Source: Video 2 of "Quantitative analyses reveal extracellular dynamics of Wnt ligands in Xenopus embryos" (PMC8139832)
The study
The authors use live imaging, fluorescence correlation spectroscopy, photoconversion and modelling to study how the secreted signalling protein Wnt8 and the secreted Wnt inhibitor Frzb behave outside cells in Xenopus laevis embryos.

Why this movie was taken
It is a second example of the photoconversion assay on Wnt8. A living gastrula (about stage 10.5 to 11.5), injected with mRNA for Wnt8 fused to the photoconvertible protein mKikGR, is imaged by confocal microscopy at a cell boundary in the animal cap. Green is unconverted mKikGR-Wnt8; red is the photoconverted form. The blue box (1.66 µm wide, 2.49 µm high; about 0.083 µm per pixel) marks where 405 nm light is applied and where red intensity is measured. Single panel, no printed clock. Acquisition was 25 frames/s for about 20 s, with photoconversion after about 4 s (100 frames), played at real speed; the file repeats some frames. The paper does not identify the green patch outside the box.

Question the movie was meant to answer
What happens to the red signal, inside the box and next to it, in the seconds after photoconversion?

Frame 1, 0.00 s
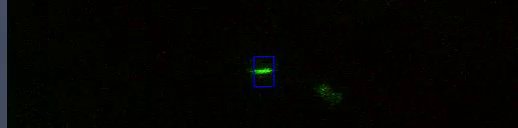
Wnt8 is accumulated at a contact between two living animal cap cells, in a short stretch of boundary that fills the width of the box and extends just past one side. Cells secrete this lipid-modified ligand into the narrow intercellular space, where it can reach Frizzled receptors on neighbouring cells. Other work in Xenopus shows that Wnt8 gathers in discrete patches on clusters of N-sulfo-rich heparan sulfate proteoglycans, so this bright strip is probably such a patch. The two facing membranes are too close to resolve, so the frame cannot tell which cell holds the ligand, or separate surface-bound protein from protein just inside.

Beyond the strip, the boundary is almost dark. Wnt8 there is either sparse or moving too fast to register, since freely diffusing molecules add little light to any one pixel. A second, more diffuse patch lies outside the box; it could be Wnt8 at another contact or inside a cell, and nothing here decides.

The strip carries unconverted mKikGR-Wnt8, with no clear red signal, as expected before the 405 nm pulse. The pulse will mark the molecules present here at one moment. Tightly held ligand should keep red signal in the box; mobile ligand should leave, and if it moves along the boundary or rebinds nearby, red may appear next to it.

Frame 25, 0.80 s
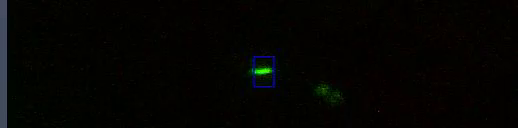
The Wnt8 patch keeps its place over this interval: the ligand stays concentrated on the same stretch of cell contact and does not spread along the boundary. A freely diffusing protein of this size, at roughly 10 µm²/s, would cross the width of the box in one or two tenths of a second, so an unanchored cluster should already have dispersed. Something is therefore probably retaining Wnt8 here, consistent with binding to heparan sulfate, though an enclosed pool just inside a membrane would also persist.

The strip brightens by about a tenth over this interval, its short tail outside the box by about a third, and the separate diffuse patch by nearly a fifth. Because sites about 5 µm apart rise together within a second, this probably reflects imaging or mKikGR settling as the recording starts, not Wnt8 gathering at the contact.

Retention does not mean that the same molecules stay put. Wnt8 could be leaving and being replaced at equal rates, which unconverted signal cannot reveal. No distinct photoconverted signal has appeared, so this is still the baseline before the pulse. The diffuse patch keeps its place, and its identity remains open.

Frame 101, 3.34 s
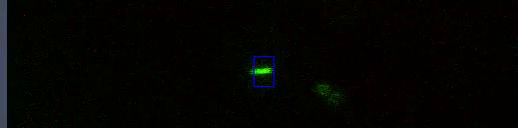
The Wnt8 patch has not visibly changed: the ligand still occupies the same stretch of cell contact at about the same brightness, and no lasting red signal rises above the scattered noise. Retention now extends past three seconds, many times longer than free diffusion would need to empty the box. This strengthens the case that something holds Wnt8 here, probably heparan sulfate chains, or that any molecules leaving are replaced about as fast as they go.

The steadiness also sets the baseline for the pulse. Repeated scanning is not obviously bleaching or converting mKikGR-Wnt8, and the contact between the cells has not shifted, so cell movement is not carrying the patch out of the box. A sudden red rise at about 4 s could therefore be attributed to the 405 nm light. The diffuse patch outside the box also stays in place, flickering only slightly, and remains unidentified.

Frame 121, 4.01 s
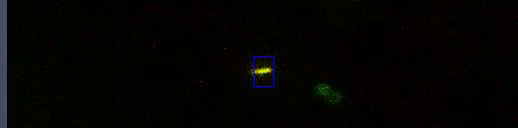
The 405 nm pulse has now tagged the Wnt8 held at this contact: at 4.01 s strong photoconverted signal appears along the strip, where there was none above the constant leak of unconverted light. In Kaede-type proteins such as mKikGR, violet light cleaves the backbone beside the chromophore. The switch is irreversible, so this signal now follows the tagged molecules themselves. Conversion is partial: unconverted signal drops by about a fifth, and the two forms overlap along the same stretch, including the short tail just outside the box.

The diffuse patch gains no converted signal, so conversion was local. Its unconverted signal does jump by about 15% with the pulse, which is probably stray violet light or a pause in scanning reviving dark mKikGR, so unconverted brightness just after the pulse is not a pure measure of Wnt8 amount.

The tagged ligand has the strip's shape, with no trail along the boundary. The faint converted halo inside the box keeps about the same proportion to the strip as the unconverted halo did, so it is probably blur. Any freely diffusing Wnt8 could already have escaped within this tenth of a second, so what remains probably favours the slower, bound molecules. Whether they stay or exchange cannot yet be judged.

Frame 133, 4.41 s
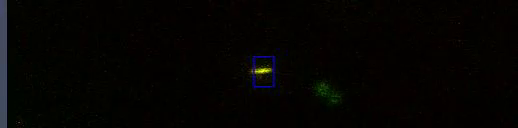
Most of the tagged Wnt8 stays at this contact in the first 0.4 s after the pulse: photoconverted signal remains bright along the same strip, having slipped by only about 5%, little more than the flicker between frames. Newly arriving ligand does not carry the tag, so unless the violet light was still converting molecules, this weakens the idea that the whole patch is held steady by very fast turnover. At about 10 µm²/s, free protein would typically move almost 3 µm along the boundary in this time, well beyond the box.

Most visible ligand is therefore probably bound, perhaps to heparan sulfate, or unbinds and is recaptured within the patch; enclosure just inside a membrane remains possible. Unconverted signal falls by about a tenth, and the untouched diffuse patch also begins to lose the brightness it gained at the pulse, so this part is probably mKikGR relaxing and not ligand leaving.

No converted signal builds up on the adjoining boundary or in the diffuse patch. A small escaping fraction could be too dilute to see, and slower exchange needs longer to show.

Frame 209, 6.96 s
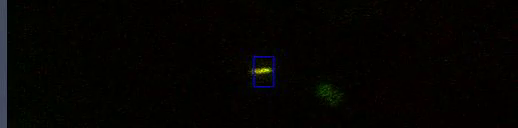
The contact is now losing tagged Wnt8: by almost three seconds after the pulse, the converted signal on the strip has fallen to roughly 70-75% of its starting level, although single frames flicker enough to hide the trend. The loss is fast compared with protein tightly locked in place, yet far slower than free diffusion, which would have emptied the box in a fraction of a second. Most of the visible ligand is therefore still held, probably on heparan sulfate, while a part is being released or going dark.

Unconverted signal falls by only about a tenth over the interval, in step with the untouched diffuse patch, so that share is probably common fading or relaxation of mKikGR. The tagged form falls about twice as much, and the mixture drifts toward untagged Wnt8. Escape from the patch would explain this, but so would quicker bleaching of the converted form.

The strip does not lengthen or widen as it dims, and no converted signal gathers on the neighbouring boundary; the short tail dims with the strip. Ligand that leaves is therefore not visibly recaptured beside the patch. The diffuse patch stays unconverted.

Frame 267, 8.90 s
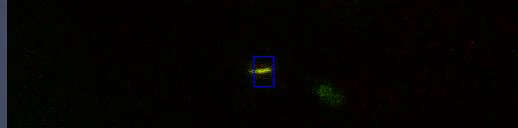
Tagged Wnt8 keeps declining at this contact: nearly five seconds after the pulse, its signal is down to a little under two thirds of the starting level, from roughly 70-75% at 6.96 s. The fall is slower than in the first seconds, as expected if the most loosely held molecules go first or if the pool decays toward a more firmly bound remainder. The strip's brief tilt toward untagged Wnt8 at 7.93 s is flicker, since it recovers by 8.26 s, but it sits on a real slow drift in the same direction.

Unconverted signal changes by only about 5%, close to the diffuse patch, so common fading explains just part of the tagged loss. Individual bonds could be brief: Wnt8 released from one heparan sulfate chain could be caught by the next within the patch before it finally escapes. Binding to Frizzled might also contribute, and an enclosed pool inside a cell is not excluded.

No converted signal builds up on the adjoining boundary, and the diffuse patch stays unconverted, so the frames show no recapture of escaped ligand there.

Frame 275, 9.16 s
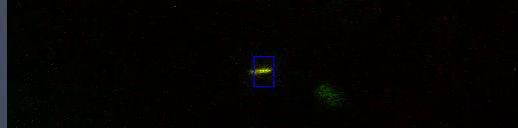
The system did not visibly change: over this quarter of a second, tagged Wnt8 stays on the same stretch of cell contact, and its brightness and its mixture with unconverted Wnt8 vary only within frame-to-frame flicker. At the slow rate of loss seen so far, only a percent or two would leave in this time, so no change is expected. Free ligand could have crossed the box, so what is still here fits binding, or release and rapid recapture within the patch.

The short tail of the patch just beyond the box is where slow hopping between neighbouring binding sites should appear first. It has carried tagged ligand since the pulse, at about a fifth of the strip's level, and gains none here. Isolated converted-channel specks far from the contact come and go between frames, so they are probably detector noise and not escaped Wnt8. The diffuse patch outside the box remains unconverted.

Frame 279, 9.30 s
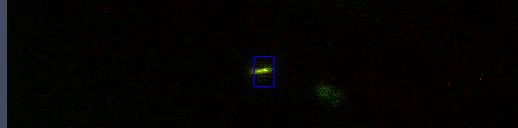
The system did not visibly change: tagged Wnt8 stays on the same stretch of cell contact, and its brightness and its mixture with unconverted Wnt8 vary only as much as neighbouring frames do. The interval, 0.14 s, is about the time a free molecule would need to cross the box, so the unchanged strip again fits ligand that is bound or quickly recaptured, most likely on heparan sulfate. It cannot show how long single bonds last, because release and rebinding within the patch would look the same as continuous binding.

No converted signal builds up on the adjoining boundary. A few converted-channel specks far from the contact appear in only one frame, as unconnected points with no path from the strip, so they are probably detector noise and not escaped ligand. The diffuse patch stays unconverted and unidentified.

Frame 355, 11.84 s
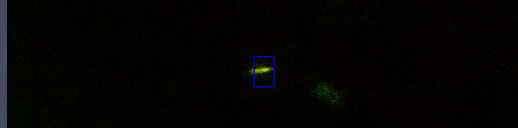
About half of the tagged Wnt8 signal has now gone from this contact, nearly eight seconds after the pulse: it falls from a little under two thirds of its starting level at 9.30 s to about one half. What remains still lies on the same strip, which has neither lengthened nor widened. Loss without spreading suggests that ligand leaves its binding sites, probably heparan sulfate, and then moves away fast and dilute, instead of creeping along the boundary from site to site.

Unconverted signal on the strip stays level over the same interval, so the mixture shifts because the tagged form declines. That argues against the whole contact simply dimming or moving out of focus. It does not exclude faster bleaching of the converted form, or untagged Wnt8 arriving just quickly enough to offset fading.

No converted signal builds up on the adjoining boundary: the short tail keeps about a quarter of the strip's level and does not brighten steadily. The diffuse patch stays unconverted and fades slightly. The isolated specks seen far from the contact at 9.30 s did not persist, which supports detector noise.

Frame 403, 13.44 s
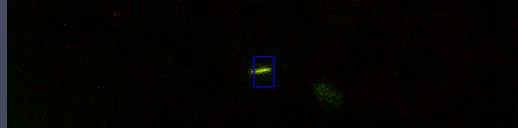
The system did not visibly change: tagged Wnt8 is still held on the same stretch of cell contact more than nine seconds after the pulse. Its mixture with untagged Wnt8 tips briefly toward the untagged form at 12.11 s but has recovered by 12.37 s, too fast and too reversible to be real exchange.

The short tail just outside the box shows faint mixed signal in several frames. This could be tagged ligand hopping to nearby binding sites, or simply molecules converted at the blurred edge of the violet light. It does not steadily brighten or lengthen, so the frames show no progressive spread.

Retention of the visible pool does not mean that all Wnt8 is immobile. Correlation spectroscopy in the same study detected a small, freely diffusing population, which would be too dilute and fast to register here. The bright strip therefore probably reports mainly the bound majority. The diffuse patch stays unconverted.

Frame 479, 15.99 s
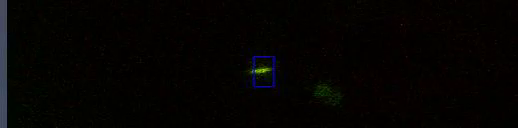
Tagged Wnt8 declines further at this contact: about twelve seconds after the pulse, a little over 40% of the starting signal remains, down from nearly half at 13.44 s. Unconverted signal falls by only a few percent, so the mixture keeps moving toward untagged Wnt8. The remainder stays on the same narrow strip, so the ligand still visible is held while the rest is released, or bleached, over seconds.

The short tail outside the box is where slow hopping should show first. It carries more converted signal around 14.4 to 15.0 s, but untagged signal rises there too and the converted gain is lost by 15.99 s. Small movement of the contact would raise both forms together, so this is not good evidence of hopping. At 15.55 s a few faint specks line up beyond the tail along the boundary, but they are gone by 15.99 s. Bound ligand would not vanish so quickly, so noise is the likeliest cause, although a few escaping molecules cannot be ruled out.

If the strip is extracellular, cells probably keep this Wnt8 as a local store on heparan sulfate that empties gradually. The diffuse patch stays unconverted, so it shows no recapture of tagged ligand.

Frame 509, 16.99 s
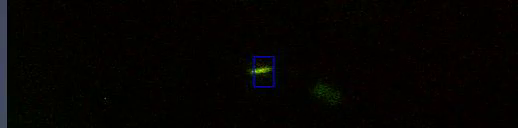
The system did not visibly change: about 13 seconds after the pulse, tagged Wnt8 still occupies the same stretch of cell contact, at about 40% of its starting signal. Over this second its brightness and its mixture with untagged Wnt8 vary only within flicker, and no tagged ligand builds up on the adjoining boundary or in the still-unconverted diffuse patch.

The strip reports only net loss from the patch, not movement inside it. The violet light tagged nearly the whole patch at once, so Wnt8 could hop between heparan sulfate chains within it without changing the picture. Tight binding with occasional release and confined hopping with occasional escape therefore look the same here; converting only part of a patch would help separate them. An enclosed pool inside a cell also remains possible.

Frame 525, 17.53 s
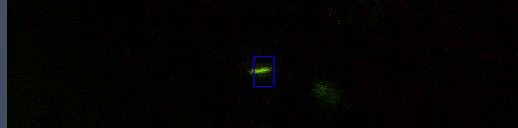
The system did not visibly change: about 13.5 seconds after the pulse, tagged Wnt8 still occupies the same stretch of cell contact. The strip looks slightly more weighted toward untagged Wnt8 at 17.53 s, but no more than in earlier swings that recovered, so this is not evidence of exchange.

The hold also applies across the contact. The strip stays narrow, and no converted spot separates from it toward either cell, so the frames show no uptake of tagged ligand. That is unsurprising, since in other cells endocytosis usually takes tens of seconds to minutes, and a vesicle staying close to the membrane would not be resolved from the strip. The absence of visible uptake therefore does not mean that the cells cannot internalise this Wnt8 later.

The neighbouring boundary gains no lasting converted signal, and the diffuse patch stays unconverted.

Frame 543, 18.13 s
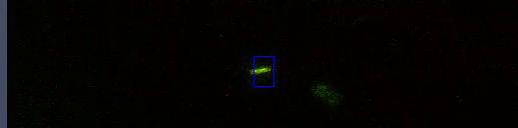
The system did not visibly change in this short interval: about 14 seconds after the pulse, tagged Wnt8 still occupies the same stretch of cell contact, at about 40% of its starting signal. The tilt toward untagged Wnt8 at 17.53 s does not grow, so it was flicker.

Over the whole time since the pulse, the tagged pool has lost more than half, at first about 12% per second and in the last two seconds too slowly to measure. A single kind of freely leaving molecule would not slow in this way, so the remainder is probably held more firmly or recaptured better. Bleaching would add to the apparent loss. Fresh conversion by the imaging light could hide loss, but the diffuse patch, scanned by the same light, gains no clear converted signal. That argues against much topping up, although the patch is dim and slight conversion there could be missed.

The neighbouring boundary gains no lasting converted signal. The remaining store fits binding or recapture on heparan sulfate, without excluding an enclosed pool inside a cell.

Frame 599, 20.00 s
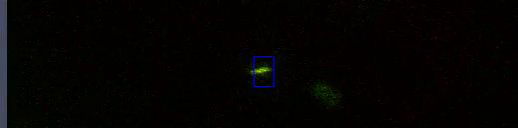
Tagged Wnt8 remains at this contact as the movie ends, about 16 seconds after the pulse, but at only about 40% of its starting signal. It barely changes over these last two seconds, so the early decline has nearly levelled off, and the strip's slightly ragged look at 20.00 s is flicker.

The contact thus holds at least two behaviours: a part of the Wnt8 that leaves, or goes dark, over several seconds, and a part that stays. The strip has not spread along the boundary, and the short tail has lost about half of its own tagged signal instead of gaining any. A review by the same group describes bound Wnt8 as occasionally released and then diffusing away, without being trapped on the adjacent surface (PMC7371957). Fast, dilute escapees of that kind would leave no trail, as here.

Cells could thus keep a bound store, probably on heparan sulfate, that slowly feeds the mobile pool. Unconverted Wnt8 shows no net refilling of the strip. The diffuse patch remains unconverted and unidentified.

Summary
Animal cap cells secrete Wnt8 into the narrow space between them, where other work shows that it gathers on N-sulfo-rich heparan sulfate clusters (PMC5719454). From 0 to 3.98 s, Wnt8 stays concentrated on one short stretch of cell contact, far longer than free diffusion would allow, so it is probably bound or repeatedly recaptured. A small rise in brightness at the start, shared with a separate patch, is probably an imaging effect. At 4.01 s, violet light irreversibly converts part of this pool.

The tagged signal then declines steadily on the same strip: to roughly 70-75% by 6.96 s, about half by 11.84 s and about 40% at 20.00 s, after correcting for leak of unconverted light. The fall is fast at first and nearly flat in the last few seconds, close to an exponential with a time constant of about 7 s and a remainder that stays. The strip neither lengthens nor widens. This fits a bound store that slowly releases ligand into a fast, dilute pool, with some molecules held more firmly; an enclosed pool inside a cell is not excluded.

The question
Inside the box, converted signal appears abruptly at 4.01 s and then falls by about 60% in 16 s. Next to the box, none builds up: the short tail, tagged from the start, loses about half of its converted signal, and the boundary beyond it on both sides shows only blur that dims with the strip. The diffuse patch stays unconverted.

The companion recordings make this informative. Another Wnt8 contact (Video 1) behaves alike, losing about half of its tagged signal without spread. In the Frzb recording (Video 3), by contrast, tagged signal in the box falls while it roughly doubles a few micrometres away along the boundary, and the boundary as a whole keeps about 90%. If the imaging was equally strong, bleaching explains only about a tenth of the loss, so most of the Wnt8 decline is probably real departure. Fully separating escape from bleaching would still need a fixed-embryo control.

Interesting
First, tagged Wnt8 drops by about 60% while unconverted Wnt8 on the strip falls by only about 30%, in step with the diffuse patch, which never received the pulse. The shift in mixture therefore comes from loss of the tagged form, without visible net refilling by fresh ligand. I am confident of the loss, less sure about refilling, because fading could mask it. Bleaching the strip and following its recovery would test this.

Second, Wnt8 vanishes without a trail, whereas Frzb spreads along its contact. Wnt8 binding sites may be sparse beside the patch, while those for Frzb may line the boundary. I am confident of the difference between these recordings, unsure of its cause. Co-imaging N-sulfo and N-acetyl heparan sulfate, then digesting them, would test it.

Third, the diffuse patch consists of two adjoining rounded bodies, each about a micrometre across and about 5 µm from the strip. Over the movie their peaks flatten and merge and they drift by about 0.2 µm, while their summed signal ends close to where it began. The strip stays sharp, so the whole plane is not losing focus. They may be intracellular vesicles or out-of-plane contacts moving slightly; I have low confidence. A membrane marker with z-stacks, and surface staining without permeabilization, would identify them.

